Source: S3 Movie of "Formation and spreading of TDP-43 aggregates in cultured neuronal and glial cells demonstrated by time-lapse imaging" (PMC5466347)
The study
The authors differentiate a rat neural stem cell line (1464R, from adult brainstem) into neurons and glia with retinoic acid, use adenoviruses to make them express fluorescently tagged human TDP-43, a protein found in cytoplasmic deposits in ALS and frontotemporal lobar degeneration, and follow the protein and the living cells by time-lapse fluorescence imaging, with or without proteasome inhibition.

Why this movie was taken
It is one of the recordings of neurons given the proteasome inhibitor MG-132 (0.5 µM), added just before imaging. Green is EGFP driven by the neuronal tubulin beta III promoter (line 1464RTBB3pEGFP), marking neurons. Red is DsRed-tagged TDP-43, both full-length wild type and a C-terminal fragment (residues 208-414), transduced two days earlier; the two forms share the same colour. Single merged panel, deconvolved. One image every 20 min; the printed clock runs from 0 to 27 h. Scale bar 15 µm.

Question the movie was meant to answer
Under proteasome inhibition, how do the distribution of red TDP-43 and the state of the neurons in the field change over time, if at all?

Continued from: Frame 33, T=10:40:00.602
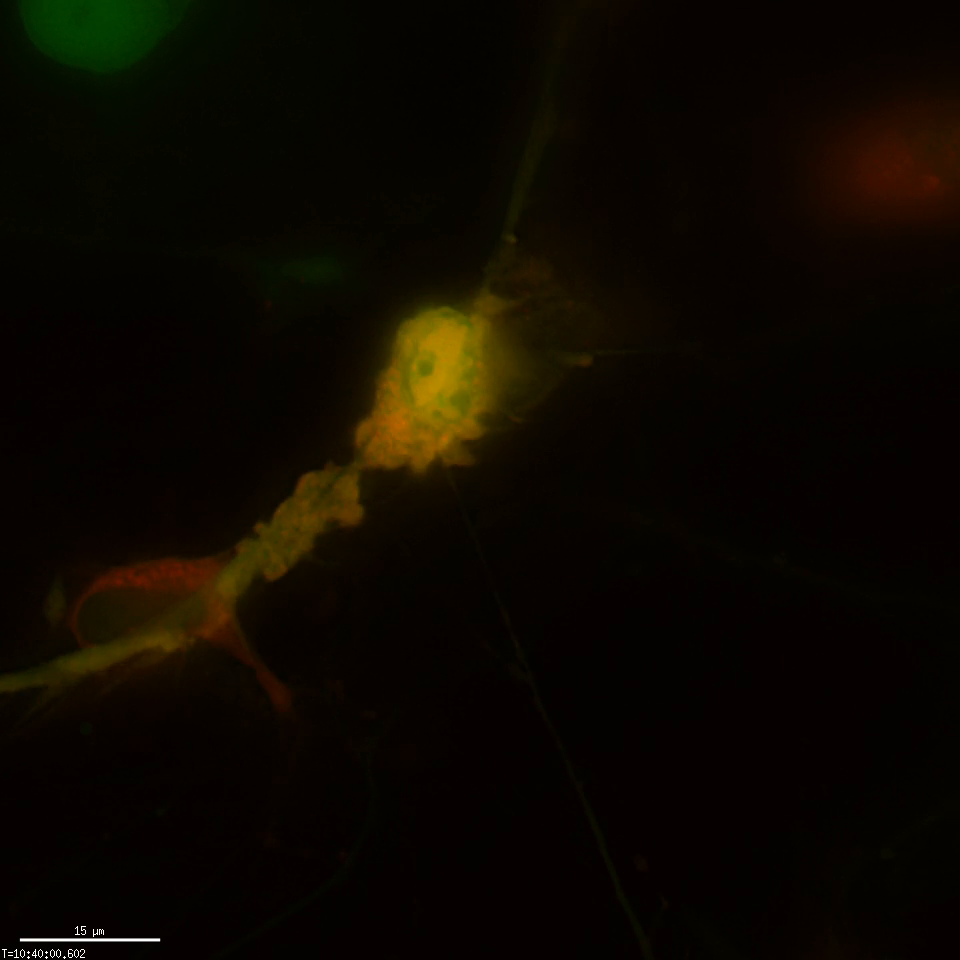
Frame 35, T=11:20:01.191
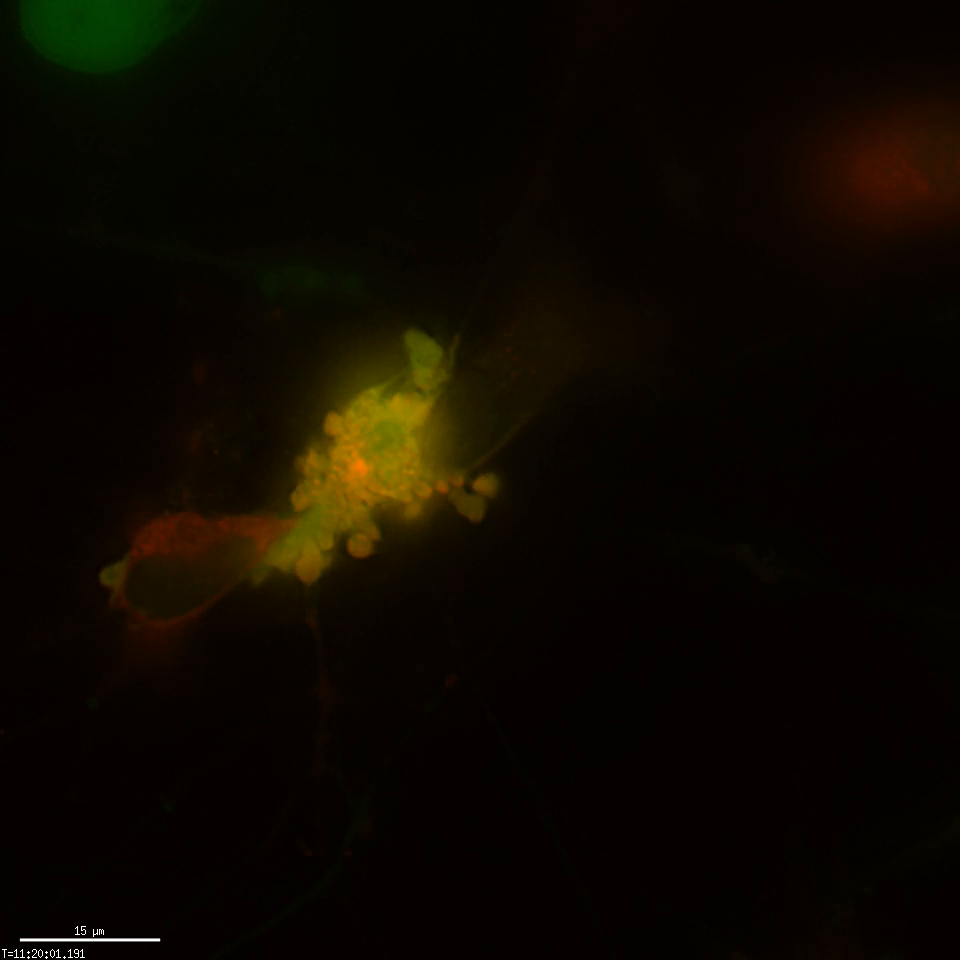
The neuron is now collapsing, probably by apoptosis, so the earlier "possible injury" reading becomes likely death. By 11:00 rounded blebs cover its soma and thick neurite, as expected when actomyosin contraction detaches membrane from the weakened cortex. By 11:20 that neurite has drawn back from beyond the granular neighbour, the upward process has beaded and shrunk to a lobe with a thin strand, and the right side carries a chain of rounded fragments. The soma retains EGFP, so its membrane has probably not ruptured widely.

TDP-43's distribution also reverses. Between 10:40 and 11:00 the nucleus loses DsRed relative to EGFP, becoming poorer in TDP-43 than its surroundings, while a compact bright focus appears beside it. Nuclear leakage or export could explain the loss, although overlying blebs and changed focus complicate it. The focus could be aggregated fragment or puncta packed together by collapse. Because blebbing began before it, this neuron gives no evidence that the focus triggered death. The neighbour shifts and its process thins, but it does not bleb.

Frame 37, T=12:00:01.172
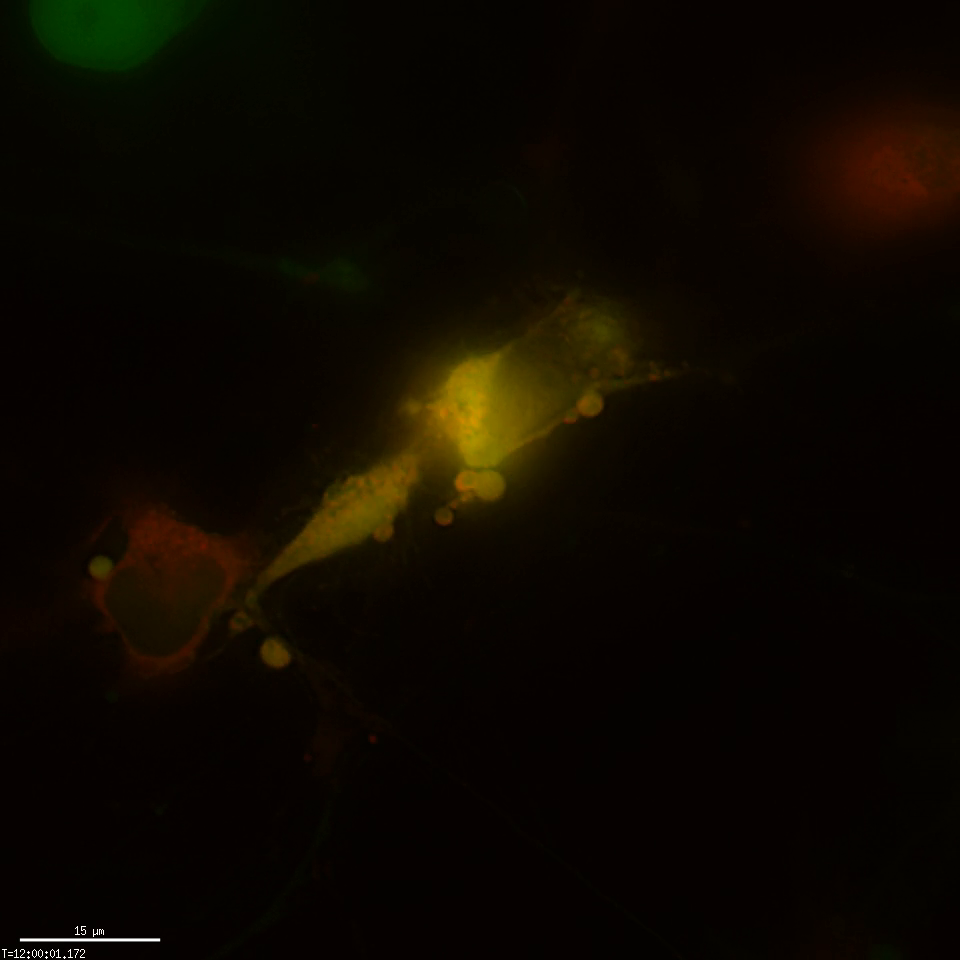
The neuron pulls out of its collapse, so blebbing was at least temporarily reversible and my "likely apoptosis" reading was premature. At 11:40 blebs still cover the soma and thick neurite. By 12:00 most have gone: the soma has a smooth edge and lies about 10 µm closer to the dim body, and the thick neurite is again a tapered spindle joined by a faint neck. Cortical actin probably re-formed beneath the blebs while renewed adhesion or traction stretched the cell, perhaps along the dim body. Rounded pieces carrying EGFP and DsRed remain beside both cells, probably stalled blebs or severed neurite remnants, so the injury left damage.

The bright TDP-43 focus loosens into puncta at the soma's rear, favouring packing by contraction over a solid inclusion. At 11:40 a bright, smooth oval with a probable nucleolar gap suggests the nucleus still held TDP-43, so its apparent loss was probably partly optical; by 12:00 its outline is unclear. The neighbour rounds up somewhat, retaining granular cytoplasmic TDP-43 around a dark nucleus.

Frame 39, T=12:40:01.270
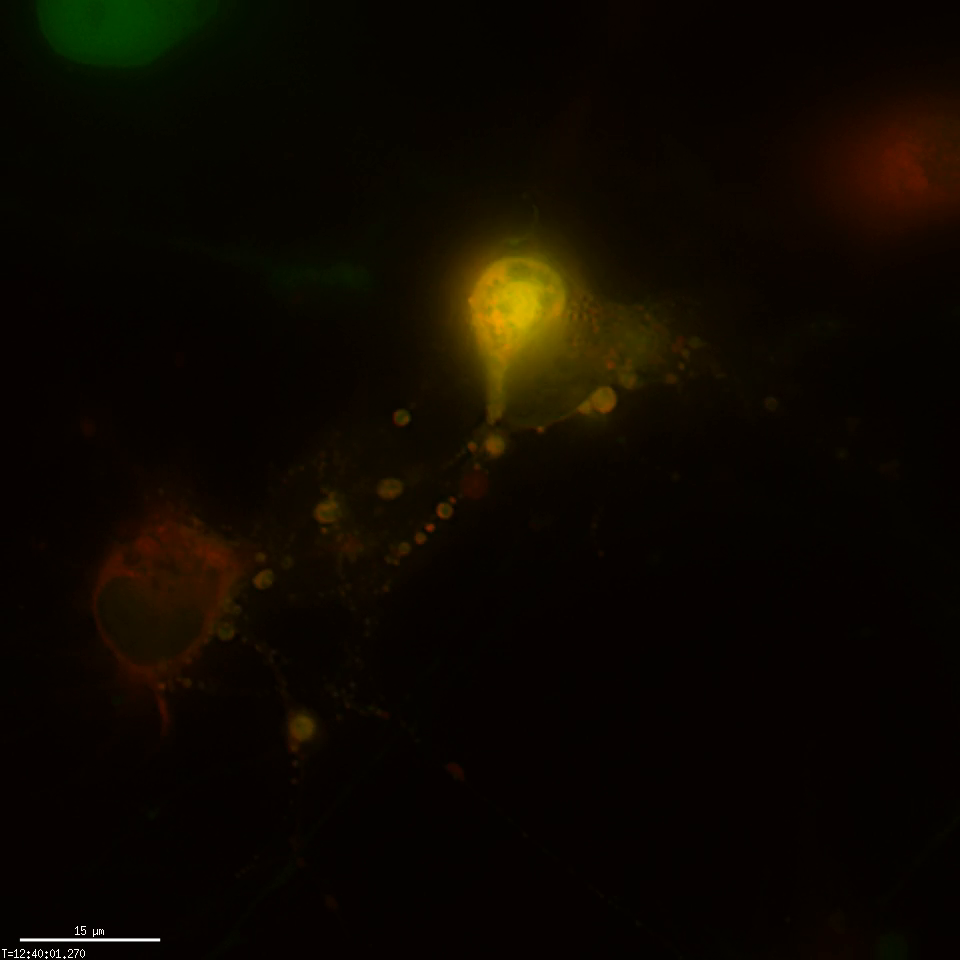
The neuron now loses its neurite arbor and rounds up, so the recovery I read at 12:00 was brief and a degenerative course, probably apoptotic, is again likelier. By 12:20 the thick neurite has shrunk to a lumpy stub with small signal-poor vacuole-like spaces, leaving only lacy strands toward the granular neighbour. By 12:40 the soma has moved about 12 µm and become a teardrop some 10 µm wide on one short stalk, while the former neurite paths are rows of separate beads. Such beading probably reflects microtubule breakdown and membrane pinching under tension. Strong EGFP retention argues against broad membrane rupture of the soma, but at least one rounded body on the neurite path already holds DsRed with little EGFP.

The soma holds a compact core bright for both EGFP and DsRed, edged by TDP-43 puncta and signal-poor pockets. Since both labels brighten, cell thickening or a condensed nucleus fits better than a TDP-43-specific inclusion. The dim neighbour stays put as the soma leaves it, and a string of the neuron's fragments is left along its border. The granular neighbour rounds further but does not fragment.

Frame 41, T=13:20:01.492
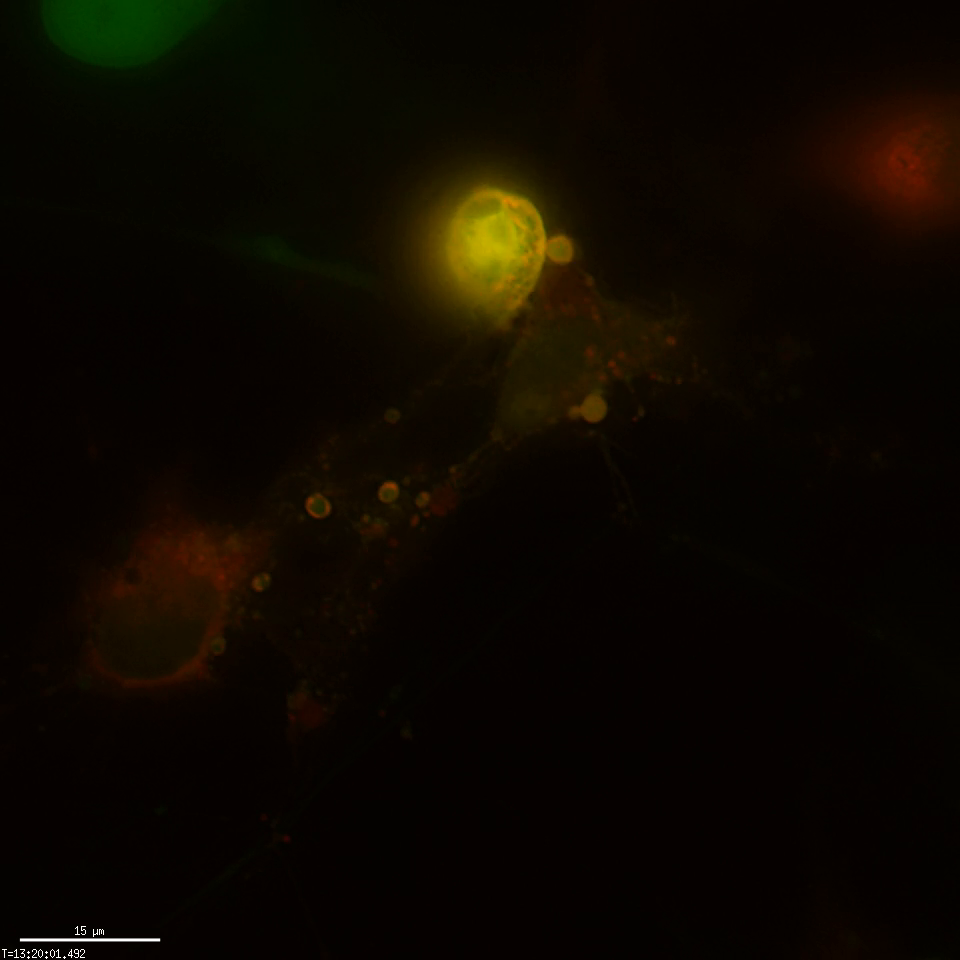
The neuron has now withdrawn almost completely from its surroundings, and a degenerative, probably apoptotic, course gains support, though rupture has not occurred: the soma keeps strong EGFP. By 13:00 it rounds into a near-sphere about 12 µm wide; by 13:20 its stalk is no longer distinct, probably thinned or out of focus as adhesions fail and actomyosin contracts, and a rounded bleb or fragment sits on its flank.

TDP-43 forms a peripheral cytoplasmic shell of puncta and short strands between signal-poor pockets, probably vacuoles, the largest lying under the shell as a smooth crescent. The core carries relatively more EGFP. If the core is the nucleus, it has become relatively poor in TDP-43, but thickness and glare prevent certainty. No single dominant inclusion is visible.

The soma's retreat uncovers the dim neighbour, which is spread and carries its own TDP-43 puncta. Fewer neurite beads remain, some now ring-like, perhaps sealed vesicles; lost ones may have been engulfed, drifted or defocused. The granular neighbour loses its short tail but stays unfragmented.

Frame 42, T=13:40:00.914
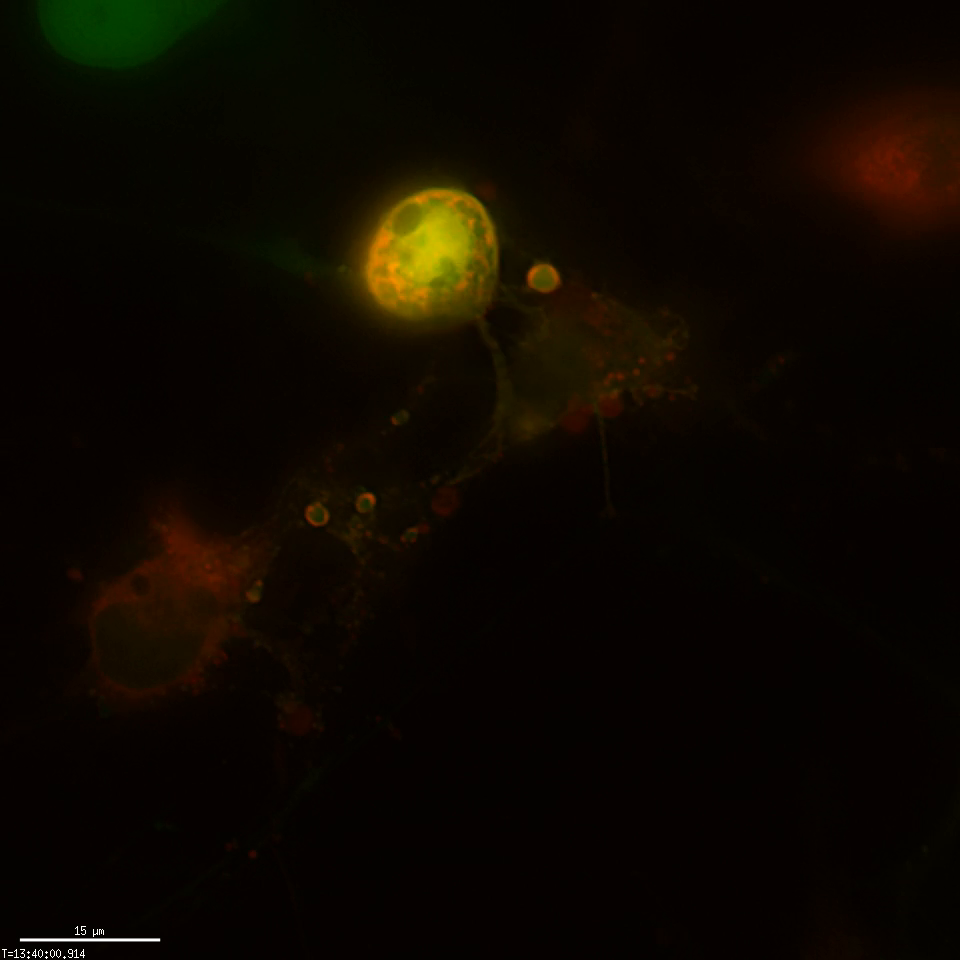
The neuron is now a rounded, weakly anchored body, still unruptured: its soma keeps strong EGFP while shifting about 7 µm away from the dim cell. A thin curved strand still links it to the dim cell's edge and the old neurite path. The soma looks broader, about 14 µm, which could be swelling or sharper focus.

TDP-43 forms a peripheral network of clumps between signal-poor, probably vacuolar, spaces, around an EGFP-richer core. The largest space is a smooth oval about 4 µm long, poor in both labels, close under the cell surface. TDP-43 is dispersed, with no single inclusion.

The flank fragment has separated into a free vesicle with a TDP-43-rich rim and EGFP inside. At the dim cell's border, the double-labelled fragments are replaced by two bodies with DsRed but little EGFP. If they are the same pieces, engulfment and acidification probably quenched EGFP while DsRed survived; leakage of EGFP through a broken membrane is an equal alternative. The granular neighbour puts out a short process, so it remains active.

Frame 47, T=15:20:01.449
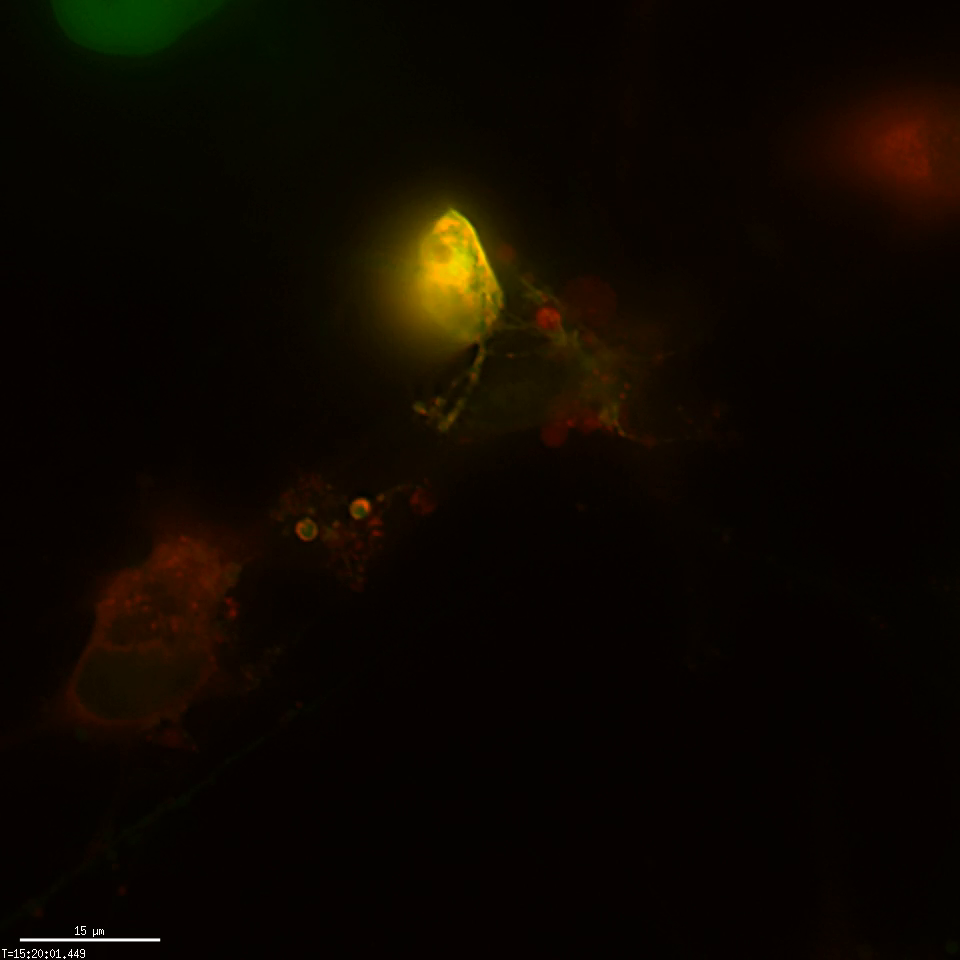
The neuron stays unruptured but poorly attached: its soma keeps strong EGFP while being drawn into a teardrop with a taut edge facing the dim cell, where fine strands still tether it. The opposite side blurs, so it is probably tilting off the substrate, and its narrower outline cannot be read as simple shrinkage. The long strand becomes beaded and shortens to a stub ending in small clumps, consistent with continued cytoskeletal breakdown.

TDP-43 now gathers at the soma's centre as well as in clumps between probable vacuoles. From 14:00 an irregular core several micrometres across becomes the brightest DsRed in the cell and stays so while the cell tilts. EGFP is also strong there, so it could be a condensed nucleus, cytoplasm packed together as the cell rounds, or a forming inclusion; the DsRed there is too bright to measure, so enrichment over EGFP cannot be judged.

The free vesicle loses EGFP but keeps DsRed between 14:00 and 14:20. Uptake and acidification by the dim cell or membrane leakage could explain this. A smooth sphere 5-6 µm wide, holding DsRed but little EGFP, also rests at the dim cell's margin. The granular neighbour withdraws its short process and shows more distinct TDP-43 puncta, perhaps lysosomes or small aggregates, without fragmenting.

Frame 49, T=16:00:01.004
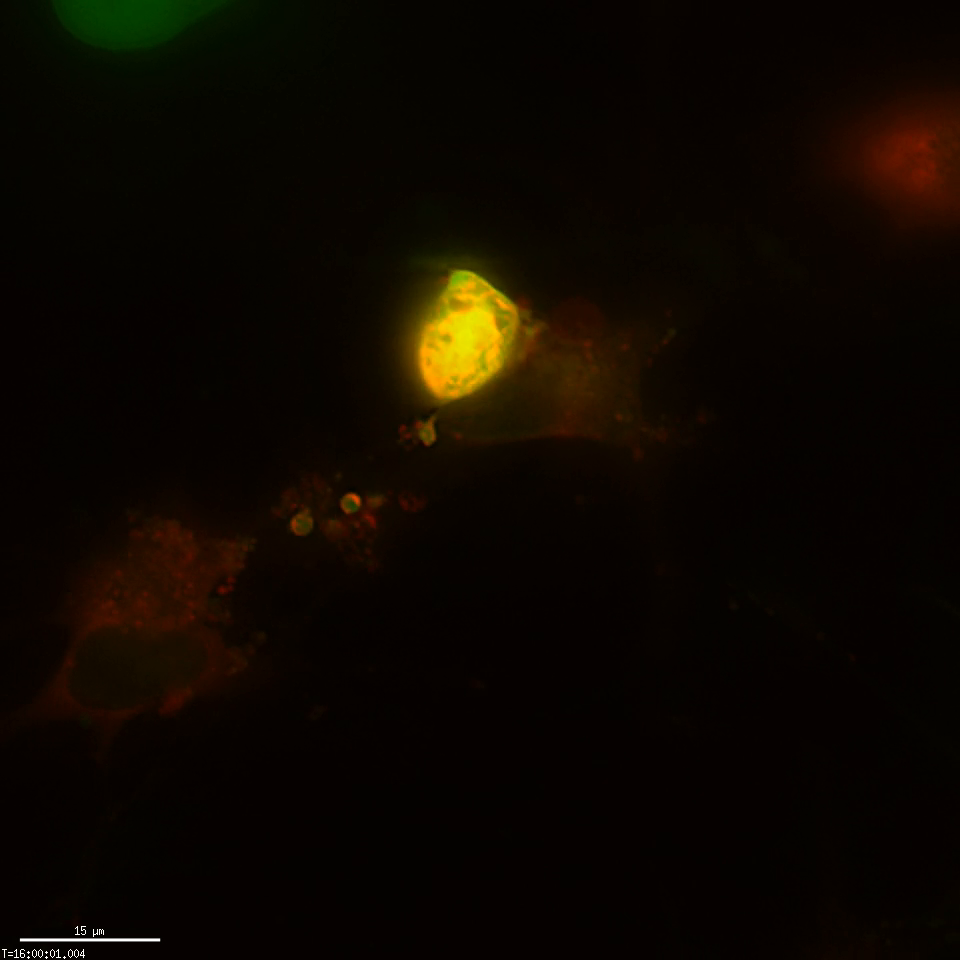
The neuron remains unruptured and is pulled back toward its old attachment, so tension still acts on this rounded body. Its soma barely moves until 15:40, then shifts about 5-6 µm by 16:00, while the beaded strand shortens against a clump of debris that stays nearly in place. Contraction of residual actomyosin or elastic recoil probably draws it in; pushing by the dim cell is possible. The fine strands over the dim cell are reduced to a tuft at the soma's flank.

The whole soma sharpens, supporting tilt rather than shrinkage at 15:20. TDP-43 forms one bright, irregular core, roughly 6 µm across, surrounded by clumps and short strands between probable vacuoles, with a TDP-43-poor, EGFP-rich pocket at the apex. The core is bright in both labels, so it may be the nucleus, compacted cytoplasm or an inclusion, and this movie cannot tell which.

The small DsRed-only bodies at the dim cell's lower edge drop out of view, through degradation or defocus, while the larger sphere at its upper margin persists. The granular neighbour flattens and extends pointed corners, so it is re-spreading under the same proteasome block, its TDP-43 still granular around a dark nucleus.

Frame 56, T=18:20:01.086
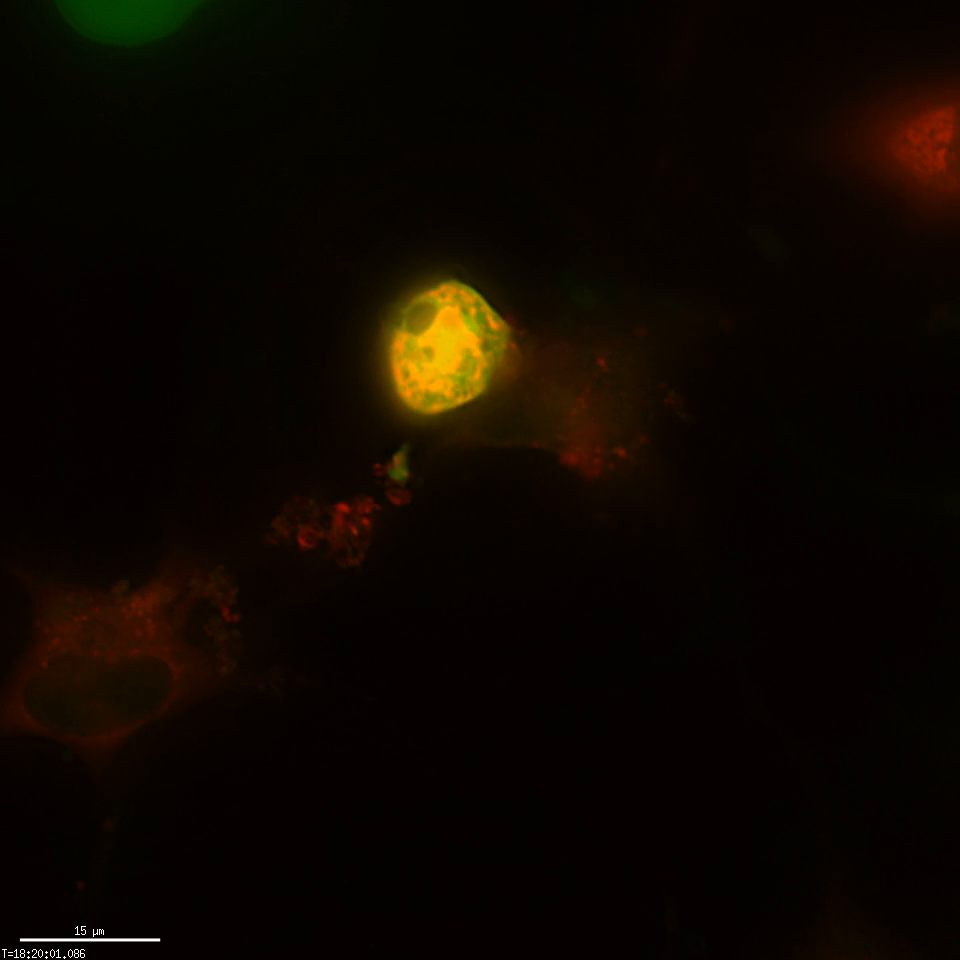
The neuron remains unruptured and settles into a rounder, vacuolated state: its soma keeps strong EGFP and shifts only about 2-3 µm. A smooth compartment about 4 µm wide, poor in both labels, becomes distinct again below the EGFP-rich apex and persists; a similar one was visible soon after the cell rounded, so it probably went out of view as the cell tilted rather than newly forming. A swollen vacuole is likeliest; proteasome inhibition can dilate the ER in other cells [PMC8910635], though a condensed nucleus cannot be excluded. The bright TDP-43 core and the clumps between these spaces persist, and the soma gains a little DsRed relative to EGFP. The strand to the debris clump thins until no link is visible.

Both ring-like neurite vesicles lose EGFP together between 16:00 and 16:20 but keep TDP-43 at their rims. Membrane leakage that spares bound or aggregated TDP-43 fits as well as acidification inside an unlabelled phagocyte.

DsRed-rich bodies reappear at the dim cell's lower edge by 16:20 and stay, so the earlier ones had probably left focus rather than been degraded; they may be lysosomes or adhering neuronal fragments. The granular neighbour's nucleus moves about 5 µm away, showing continued motility.

